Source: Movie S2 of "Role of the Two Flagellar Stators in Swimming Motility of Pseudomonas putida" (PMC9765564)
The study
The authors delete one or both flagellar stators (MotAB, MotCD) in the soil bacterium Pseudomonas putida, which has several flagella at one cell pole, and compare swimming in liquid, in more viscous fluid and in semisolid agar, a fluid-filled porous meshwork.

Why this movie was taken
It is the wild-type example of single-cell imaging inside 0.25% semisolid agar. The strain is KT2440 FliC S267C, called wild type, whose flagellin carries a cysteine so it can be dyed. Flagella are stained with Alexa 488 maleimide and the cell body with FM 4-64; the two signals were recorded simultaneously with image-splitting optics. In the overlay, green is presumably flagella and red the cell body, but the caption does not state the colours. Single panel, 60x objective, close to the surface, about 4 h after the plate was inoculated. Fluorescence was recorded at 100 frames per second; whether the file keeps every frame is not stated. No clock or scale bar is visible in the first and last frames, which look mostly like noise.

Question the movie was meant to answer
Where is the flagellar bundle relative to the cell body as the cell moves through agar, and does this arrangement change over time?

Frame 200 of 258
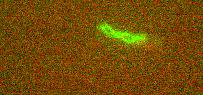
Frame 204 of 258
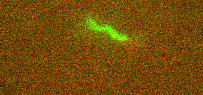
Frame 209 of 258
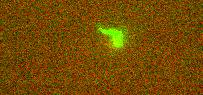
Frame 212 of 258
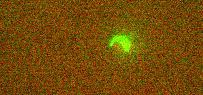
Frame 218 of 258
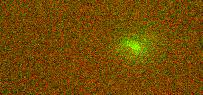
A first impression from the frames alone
After pulling backward and collapsing its tuft, the compact cell leaves in its original forward direction. Seen: the bundle leads during backing (frames 198-206), folds by 209, forms an arch by 212, and the compact flagellin pattern then travels back the way the cell had been running. Established: in liquid, pull-to-wrapped transitions of this species usually keep the direction of travel, and wrapped cells move flagellated pole first (PMC5711944). Inference: simple wrapping predicts continued backward travel, so either the cell turned end for end within the pore, the compact form is not the known wrapped mode, or the motors reversed again and a foreshortened bundle is pushing. Turning end for end while keeping the exit direction would let a trapped cell change swimming mode without losing its heading.

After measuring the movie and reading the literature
Trapped bacterium may flip while wrapping its flagella
One soil bacterium stuck in agar backs up flagella-first, then its flagella wrap around it and it leaves in almost the direction it was first heading, probably because the body swung round its flagellated end.

A wild-type Pseudomonas putida cell pushes rightward through agar, stalls for over 20 frames, then backs up leftward with its flagellar bundle in front. In liquid, a bundle that then wraps around the body keeps the cell going the same way, because the flagellated pole leads in both modes (PMC5711944). This one cell does otherwise.

No pole marker or depth information exists, so whether the cell turned end for end cannot be tested directly. The reversal itself is clear: body velocity is +4.7 px/frame in push, zero in the stall, -4.2 while backing and +2.8 during exit. Exit differs from backing by about 161 degrees and from the original push by about 9 (my arithmetic).

Separating the colours narrows the alternatives. In push the body lies 26 px ahead of the bundle centre; during exit it lies 1-4 px behind it, inside the compact green. That and the lower speed argue against a foreshortened pushing bundle. The authors also label the compact form 'wrap', with an arrow pointing right (Fig. 4D).

The likely route is a swing of the body about the bundle's root. Between frames 205 and 208 the body moves about 18 px relative to the bundle end, from its right to its left, and at 208 bare red lies left of thick green. Three results count against certainty. The same measure failed in stall frames, where the body should have been well ahead of the bundle end but read within about 1 px of it. The measured swing is about 87-108 degrees, not 180. And coils hide the true root after frame 209. I put pole exchange at about 0.65.

It is not a rule: 1 of 3 scored pull-to-wrapped events reversed. In the mutant movies the track turned about 38 degrees (S4) and 29 degrees (S3; my arithmetic). One wild-type and two mutant events cannot separate strain from chance.

Nor is the idea new. Simulations give pull-pause-wrapping turns peaked at 135-140 degrees and say that the body turns on entering wrapping, perhaps aiding escape (PMC9021275); others tie the turn to flagellar phase (PMC13507449). Agar tracking reports frequent reversals (PMC12205082).

What is left is one imaged candidate in a gel. The paper draws the reversed arrow but, in the text read, does not discuss the turn. Its cause is untested, and a heading-preserving strategy is unsupported. A pole-marked strain imaged in three dimensions, over many transitions in agar and liquid, would settle it.

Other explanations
1) Motors reversed again and a foreshortened bundle pushes (about 0.07). For: compact, partly out of focus, so probably tilted; the small red-green offset alone cannot exclude steep tilt. Against: body leads by +26 px in push but lies 1-4 px behind green in exit; exit is slower, yet covers about 30 px in the plane in 12 frames, hard for a steeply tilted rod. 2) Wrapped without end-for-end turn, moving flagellated pole last, or turning later out of the plane during the slow f213-232 (about 0.2). For: no pole marker, failed angle control, coils hide the base from f209. Against: wrapped cells are described as pole-first, and the left of the body is not covered by green at f208. 3) Passive recoil of the gel (about 0.05). Against: sustained exit after a slow phase. 4) Splicing, bleed-through or registration artefact (<0.03 for the reversal itself): no repeated frames, red not positive under extended green.

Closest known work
Nearest: PMC9021275 (opened), simulations: pull-pause-wrapping turns peak at 135-140 deg, the body turns as it enters wrapping, and this may aid escape near walls. Same: large turn on entering wrapping. Differs: model, one superflagellum, no gel, pause before wrapping. PMC5711944 (opened): same species in liquid, pull-to-wrapped turn angles small and centred on zero; here about 161 deg. PMC13507449 (opened): simulations in shear, flagellar phase sets the pull-to-wrapped turn, buckling turns the body. PMC12205082 (passages; its Fig. 1C not viewed): agar runs and immobile events, often with reversal; I found no per-event pole orientation. PMC13507469 (passages): turn-angle bias in agar, mode transitions only hypothesised as mechanism. PMC12820085 (passages): wrapping in 1-um passages where U-turns are impossible. PMC7326100, PMC13188907: abstracts only. Alirezaeizanjani 2020 and Park 2024 not read. Left as new: one imaged candidate in a gel.

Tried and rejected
Heading-preserving turning as a strategy: rejected as unsupported, 1 of 3 events. Base-to-body angle as proof of a 180 deg flip: failed control in stall frames, SD 18-68 deg in most frames before f204, swing f204-208 only about 108 deg. Red long axis gave no reliable polarity. Leading pole from colour offset in exit: -1 to -4 px, not decisive. Bleed-through as the whole red signal: red is negative under extended green, though bleed in compact frames cannot be separated from overlap. Flagellar rotation rate from flicker: not used.

